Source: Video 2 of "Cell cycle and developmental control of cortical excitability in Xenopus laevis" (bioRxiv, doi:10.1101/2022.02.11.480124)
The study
The authors film the cell cortex of Xenopus laevis oocytes, activated eggs and embryos, and measure how filamentous actin (F-actin) behaves over time. Cortical excitability means the ability of the cortex to generate travelling waves of F-actin and its regulators.

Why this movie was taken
To follow cortical F-actin in an immature oocyte treated with progesterone, which induces meiotic maturation, shortly before imaging. The nucleus lies too deep to use DNA condensation as a cell cycle marker, so cortical microtubules are imaged alongside to judge cell cycle state. Left panel: GFP-UtrCH, a probe for F-actin. Right panel: mCh-EMTB, a probe for microtubules. Both are grayscale views of the same oocyte. Swept-field confocal, 60X objective, maximum intensity projections. The printed clock is in min:sec and runs from 00:00 to 389:18; its zero is not defined. Many of the 1375 file frames are repeats. Scale bar 30 µm.

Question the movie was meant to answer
Does cortical F-actin behaviour change during meiotic maturation, and if so, when relative to changes in the microtubule signal, and is any pattern periodic or wave-like?

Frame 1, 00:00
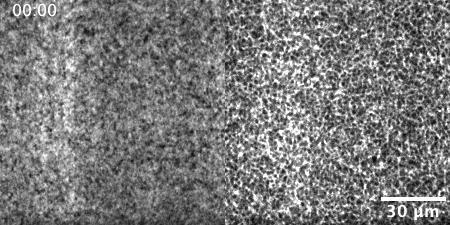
The cortex of a *Xenopus* oocyte is a thin layer beneath the plasma membrane where actin filaments, microtubules and membrane-bound granules are packed together. Immature oocytes are normally held in prophase of meiosis I with low Cdk1 activity. In other work, progesterone relieves this arrest by lowering PKA activity and promoting Mos synthesis, which leads over hours to Cdk1 activation, nuclear envelope breakdown and meiotic spindle assembly. Cdk1 also alters microtubule dynamics and the Rho-family regulators that control actin assembly, so the experiment asks whether this switch makes the cortex excitable.

At clock zero the cortex looks interphase-like, as expected if the hormone has not yet acted. EMTB marks a dense microtubule meshwork running throughout the field, interrupted by dark gaps about 1–3 µm wide, probably where granules or yolk platelets exclude the filaments. UtrCH shows F-actin as a fine, nearly even mottle, probably including microvillar actin, with no distinct wavefronts or repeating pattern. The broad, brighter F-actin band is not good evidence for a wave, because EMTB is also brighter in roughly that region, suggesting uneven illumination or cell curvature. A single frame cannot exclude low-amplitude or slow actin dynamics; this is the baseline for judging later change.

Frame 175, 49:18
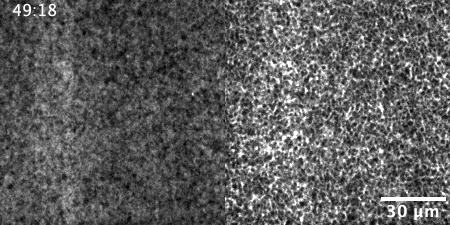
The oocyte is probably still in its prophase I arrest: nearly 50 minutes on, EMTB marks the same dense cortical microtubule meshwork, with similar gaps and no clearing. This fits an hours-long lag, known from other work, while Mos and other regulators accumulate before Cdk1 switches on.

Cortical F-actin also keeps its fine mottle, with no wavefronts or repeating pattern. The mottle rearranges locally: much of its pattern survives for two or three minutes and little for eight, as expected if filaments turn over slowly, although noise and small movements contribute. The brighter F-actin band stays in place throughout, which strengthens the earlier reading that it is optical rather than a wave.

Both probes dim slowly. UtrCH signal falls by about 15% in the first 18 minutes and by about a quarter by 49 minutes, fastest at the start but without levelling off. EMTB holds steady for about 20 minutes, then loses about 15%. Smooth losses in both channels with little change in texture are what bleaching or a slight focus change would give, so they are weak evidence for loss of either polymer.

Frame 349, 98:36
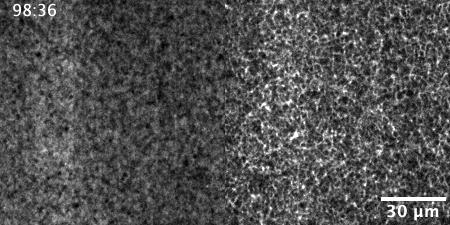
The oocyte's cortical microtubules are loosening slowly, while cortical F-actin shows no waves. EMTB signal keeps falling smoothly, to about a third below its starting level, and the mesh becomes gradually more open as gaps widen and merge in places. The change continues the drift already under way at 49 minutes and has no clear starting point. A few bright clumps stand out from about 82 minutes and hold their positions, suggesting stable bundles or knots within a sparser network. Bleaching could explain the dimming but less easily the wider gaps; a focus shift or granule movement could contribute.

Partial microtubule loss or bundling would fit early maturation signalling, perhaps through Mos–MAPK or slowly rising Cdk1 activity, but neither is measured here. The meshwork still spans the field, so the oocyte has not clearly entered M phase.

UtrCH shows much the same fine mottle and fixed optical band, without wavefronts or a repeating pattern. Its local brightness fluctuates a little more than at the start, so F-actin may be changing as gradually as the microtubules, and neither clearly comes first.

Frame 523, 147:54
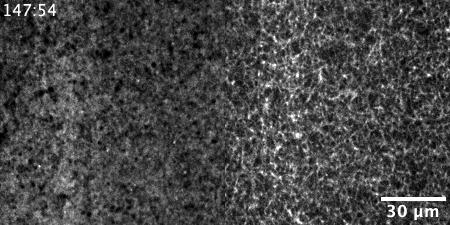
The oocyte's microtubules continue to reorganise rather than disappear. EMTB still marks a field-wide network, but its short-meshed pattern gives way in places to longer, curved strands separated by sparser patches, with little further loss of signal after about 115 minutes. Microtubules are probably being bundled or rearranged while some are lost. One bright clump persists in place throughout, so at least that part of the cortex has not drifted far. The surviving network still argues against a clear M-phase entry.

Cortical F-actin coarsens gradually. UtrCH holes, where the mottle falls well below its surroundings, grow from about 19% to 25% of the cortex, small bright UtrCH spots become more common from about 125 minutes, and local brightness fluctuates more than it did in the first hour. The greater fluctuation appears across the field and suggests that actin is assembling and disassembling more actively, without forming a wavefront.

The irregular gaps on one side at 147 minutes are less secure. UtrCH there dims steadily from about 120 minutes while EMTB does not dim in parallel, so either the actin layer is thinning locally or the outermost cortex is tilting out of the imaged depth.

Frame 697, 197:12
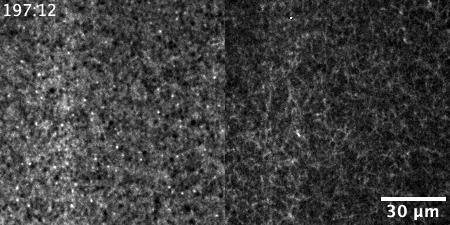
The oocyte now makes its sharpest transition so far, and it looks like entry into M phase. EMTB marks a slowly remodelling network whose signal barely changes between about 170 and 193 minutes. From about 195 minutes it falls by nearly a third in less than three minutes, leaving a faint, sparse mesh at 197. Bleaching cannot act so suddenly, so microtubules have probably depolymerised or EMTB has detached. Rising Cdk1 activity could cause either: in human cells, Cdk1 signalling removes Ensconsin/MAP7, the protein EMTB comes from, from microtubules before the network is rapidly lost (PMC5778756).

Cortical F-actin changes before and during this loss. UtrCH spots accumulate from about 150 minutes and roughly double in number between 180 and 197, while overall UtrCH signal stays nearly level. They may be small sites of new actin assembly or bundled microvillar cores. In the half hour before the collapse, local F-actin signal also fluctuates more than in the first hour, so the cortex is more dynamic as it approaches M phase, although no wavefront or periodicity is visible.

The one-sided F-actin gaps deepen until 165 minutes and then vanish between two images 51 seconds apart, with little effect on EMTB. Refocusing is the likeliest reason, so those gaps were probably not lost actin.

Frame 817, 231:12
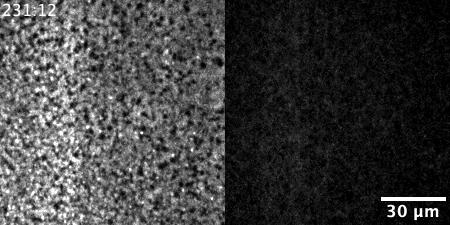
The oocyte completes the loss of its cortical microtubule network, which supports M-phase entry, probably into meiosis I. EMTB falls in one continuous collapse from about 195 to 202 minutes, with all parts of the field passing the halfway point within about a minute and a half. The long-lived bright clump disappears too, and nothing returns. A fall this abrupt is not bleaching, and a focus change alone is unlikely because UtrCH still resolves fine cortical detail. Depolymerisation is the likeliest cause, but EMTB release remains possible.

Cortical F-actin is rebuilt over a longer time. UtrCH spots reach their greatest number at about 199–214 minutes, then fade to less than a third of that by 231 as they blend into a coarser, brighter mottle. Overall UtrCH signal rises by about half and is still climbing at 231. Rounded, F-actin-poor holes roughly 2–3 µm wide sharpen meanwhile, probably where cortical or pigment granules press into a denser actin layer. Cdk1-driven changes in Rho-family signalling could promote this assembly, though more available probe could also raise UtrCH signal.

The pattern also becomes steadier: local fluctuations drop quickly as the microtubules go and are lower by 224–231 than at any earlier time relative to local signal. The actin layer is therefore denser but quieter, with no travelling front or periodicity.

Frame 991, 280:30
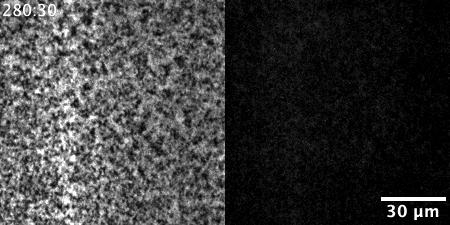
The oocyte appears to stay in a microtubule-poor, M-phase-like state while its dense actin cortex becomes unusually static. EMTB remains near background throughout, with no recovered meshwork, consistent with continued high Cdk1 activity, probably through meiosis I.

UtrCH signal reaches a plateau at about 240 minutes and then declines slightly. The pattern changes little from image to image: much of it persists for eight minutes and about half after 24, whereas the prophase mottle was largely replaced within eight. Actin is probably held in a stable layer around fixed granules, with local fluctuations the smallest in the movie so far.

Within this steady layer the texture shifts slowly. The bright UtrCH spots are mostly gone by about 240–250 minutes. The rounded actin-poor holes remain distinct until about 256, then gradually give way to a coarser, irregular patchwork with blurred, partly joined gaps. Granules may be shifting or retreating from the cortex as the actin between them spreads. A small focus change could also soften the holes, although several stay in place, arguging against large drift.

No wavefront travels, the brighter band remains fixed, and images 51 seconds apart show no strong pulses, so the patchwork is not evidence of excitability.

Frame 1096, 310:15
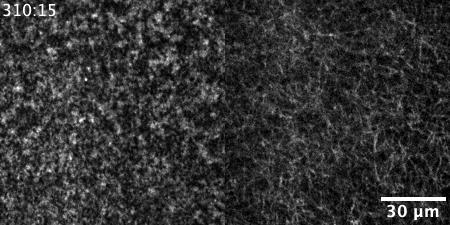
The oocyte appears to leave its M-phase-like state, with cortical F-actin falling first and microtubules regrowing a few minutes later. UtrCH stays high until about 295 minutes, then drops by more than 40% in about ten minutes, too abruptly for bleaching. EMTB is at its lowest near 298, shows a few long, isolated filaments by 300, then a branching mesh that spans the field by 310. This sparse-to-dense sequence favours polymerisation, although renewed EMTB binding could contribute. Because the F-actin loss begins several minutes before filaments appear, a single focus shift is a poor explanation.

Both changes sweep across the cortex from the same side. The UtrCH drop passes its halfway point between about 296 and 302 minutes, advancing at roughly 20 µm/min, and EMTB filament regrowth follows in the same direction at a similar speed about six minutes later. A moving front of Cdk1 inactivation could order them this way. In starfish oocytes, loss of Cdk1 activity at meiotic exit spreads across the cell and releases its block on RhoA (PMC5636809). Spontaneous activation is an alternative to the meiosis I–II transition.

The remaining F-actin gathers into brighter patches a few micrometres wide on a dim background, and local fluctuations more than double. The patches change between images, but no repeated travelling front or period is clear.

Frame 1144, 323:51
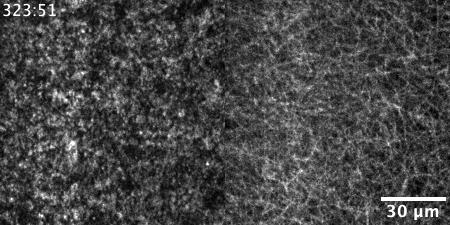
The oocyte keeps rebuilding its cortical microtubules, so the low-Cdk1-like state continues and is probably still the gap between meiosis I and II. EMTB's open mesh fills in steadily, its signal rising by more than half, and by about 319–324 minutes it is a dense, field-wide network with bright strands and crossings. Continued polymerisation is the likeliest cause, though EMTB rebinding could add to it.

Cortical F-actin stays patchy and becomes more restless. Average UtrCH signal is nearly level, so assembly and disassembly must roughly balance while the patches, a few micrometres wide, come and go. The pattern is already partly replaced between images 51 seconds apart, and the turnover quickens: at about 312 minutes some of it still survives four minutes, but by 322 most is gone within two to three. Local brightness varies about three times as much as in the preceding M-phase-like state. With EMTB rising steadily and UtrCH level, the two probes are not simply trading brightness through a focus shift.

Such rapid turnover could reflect excitability. However, no front can be followed from image to image, and 51-second spacing is too coarse to measure a period of one or two minutes, as seen in other *Xenopus* cortical waves.

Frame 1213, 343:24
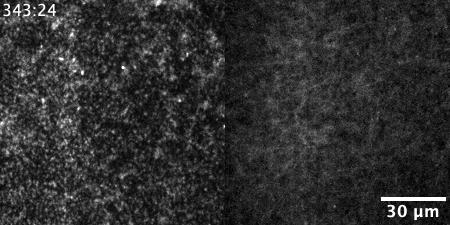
The oocyte loses its cortical microtubules a second time, which suggests that Cdk1 activity is rising again, probably at entry into meiosis II. EMTB still gains signal until about 338 minutes, as a dense network with longer, bundle-like strands and open gaps. From 339 it fades quickly, and by 343 it has lost about half its signal and nearly all its filaments, leaving a haze. The speed resembles the collapse near 195–202 minutes and again favours depolymerisation over bleaching. The microtubule-rich state therefore lasted about 40 minutes, supporting a gap between two meiotic divisions, although no chromosomes or polar body are visible.

Cortical F-actin is at its most dynamic just before this loss. Around 326–340 minutes UtrCH patches fluctuate more than at any earlier time, and little of their pattern survives beyond two minutes. Overall UtrCH signal creeps up from about 336, peaks across the field at about 340–341 as microtubules begin to go, then falls by a third by 343 as patches give way to a dimmer, finer mottle with a few bright spots. The brightening is gradual and field-wide, so it is not a passing wave. Because both signals fall together, a focus shift may contribute, but the change of texture favours real loss of actin patches. No patch front can be traced, and 51-second images cannot resolve a one-minute rhythm.

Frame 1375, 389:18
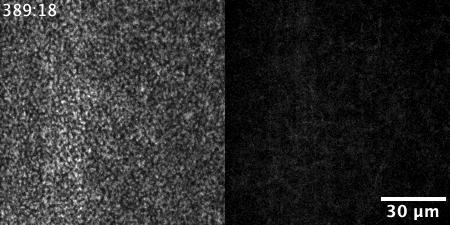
The oocyte settles into a second microtubule-poor state, probably meiosis II. EMTB is near background by about 351 minutes and shows no meshwork afterward, only a few faint, isolated filaments, clearest at about 359–373. In other work, *Xenopus* eggs arrest at metaphase II because Mos and Emi2 block cyclin B destruction. The lack of regrowth fits that arrest, but 38 minutes cannot establish it, since the first such state lasted about 100.

Cortical F-actin becomes quiet again. UtrCH patches are gone by about 346 minutes, when its signal reaches its lowest level in the movie, leaving a fine, nearly even mottle. Signal then recovers by about three-quarters by the end while the optical band stays put, so the actin layer is probably being rebuilt after the patches are lost. Much of the grain persists for several minutes, so it is mostly real structure rather than noise, and it is steadier than during the patchy phase. It lacks the rounded holes of the first M-phase-like state, so the granule arrangement or actin layer probably differs.

Overall, restless F-actin patches appear as microtubules regrow near 300 minutes and disappear together with them at about 341–346. This suggests a brief excitable window as Cdk1 activity falls between the divisions, but the images do not establish waves or a period.

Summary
Progesterone restarts meiosis in the arrested oocyte. In other work, rising Cdk1 activity then remodels cortical microtubules and, through Rho-family regulators, F-actin. Here EMTB marks a dense meshwork at 00:00 that becomes gradually dimmer, coarser and sparser, while UtrCH texture slowly coarsens and fluctuates more. Microtubules collapse in one step between about 195 and 202 minutes, probably at entry into meiosis I. UtrCH then rises by about half until about 240 minutes, and F-actin forms a bright, unusually static mottle around rounded holes (231:12), which softens into a coarser patchwork after about 256.

From about 295 minutes F-actin falls, and microtubules regrow from about 300 and span the field by 310, probably as Cdk1 activity dips between the meiotic divisions. F-actin breaks into changeable patches a few micrometres wide (323:51). Microtubules vanish again from 339 minutes and the patches go with them by about 346, leaving a quiet, fine mottle that slowly brightens to 389:18, consistent with meiosis II. Cdk1, chromosomes and polar bodies were not imaged, so these stages are inferred.

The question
Cortical F-actin behaviour clearly changes during maturation, and its changes track the microtubule signal. Before the first collapse, local F-actin fluctuation (the range within about ten minutes, relative to local signal) drifts up gradually as the microtubule mesh loosens, from about 20% at the start to about 35% at 173–193 minutes, with neither clearly first. Signal dimming may inflate the early part of this rise. The fluctuation falls to about 19% once microtubules are gone (224–275), although F-actin is then brighter. At M-phase exit the F-actin drop begins a few minutes before microtubules reappear, and fluctuation climbs to about 70% by 326–345. It falls to about 28% after the second microtubule loss.

No repeating pattern emerges: local F-actin signal loses its memory within two to three minutes in the patchy phase and does not return at a fixed interval. This does not exclude waves, because images 51 seconds apart cannot resolve a rhythm of about a minute, and a one-minute rhythm detectable in activated oocytes at finer sampling is lost at this spacing. The movie therefore supports a brief window of high F-actin dynamics between the two M-phase-like states, suggestive of excitability, but not established waves or a period.

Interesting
1. M-phase exit sweeps across the field. The F-actin drop advances at roughly 20 µm/min (296–302 minutes), and microtubule regrowth follows from the same side about six minutes later. A front of Cdk1 inactivation could drive both; in starfish oocytes a Cdk1–cyclin B gradient guides a contraction wave at about 42 µm/min (PMC5636809). Confidence is moderate for the sweep, low for the cause, because this is one oocyte and one small field. Test: image whole oocytes with a Cdk1 biosensor and EB1 comets, noting the animal–vegetal axis.

2. The two microtubule-poor states have different F-actin: bright with rounded holes at 231:12, fine and without such holes at 389:18. Granules may have moved or the actin layer may have been rebuilt. Confidence is moderate, since focus could contribute. Test: co-image labelled cortical granules, a membrane marker and a second F-actin probe in z-stacks.

3. Microtubules thin slowly for over two hours, then collapse within minutes. In human cells, Cdk1 signalling first removes Ensconsin/MAP7 and gradually weakens the network before nuclear permeabilisation triggers rapid loss (PMC5778756). The slow phase here could be similar, or mostly bleaching and EMTB release. Confidence is high for the fast step and low for the slow one. Test: label tubulin directly, film an untreated control at the same exposure, and add MEK or Cdk1 inhibitors.

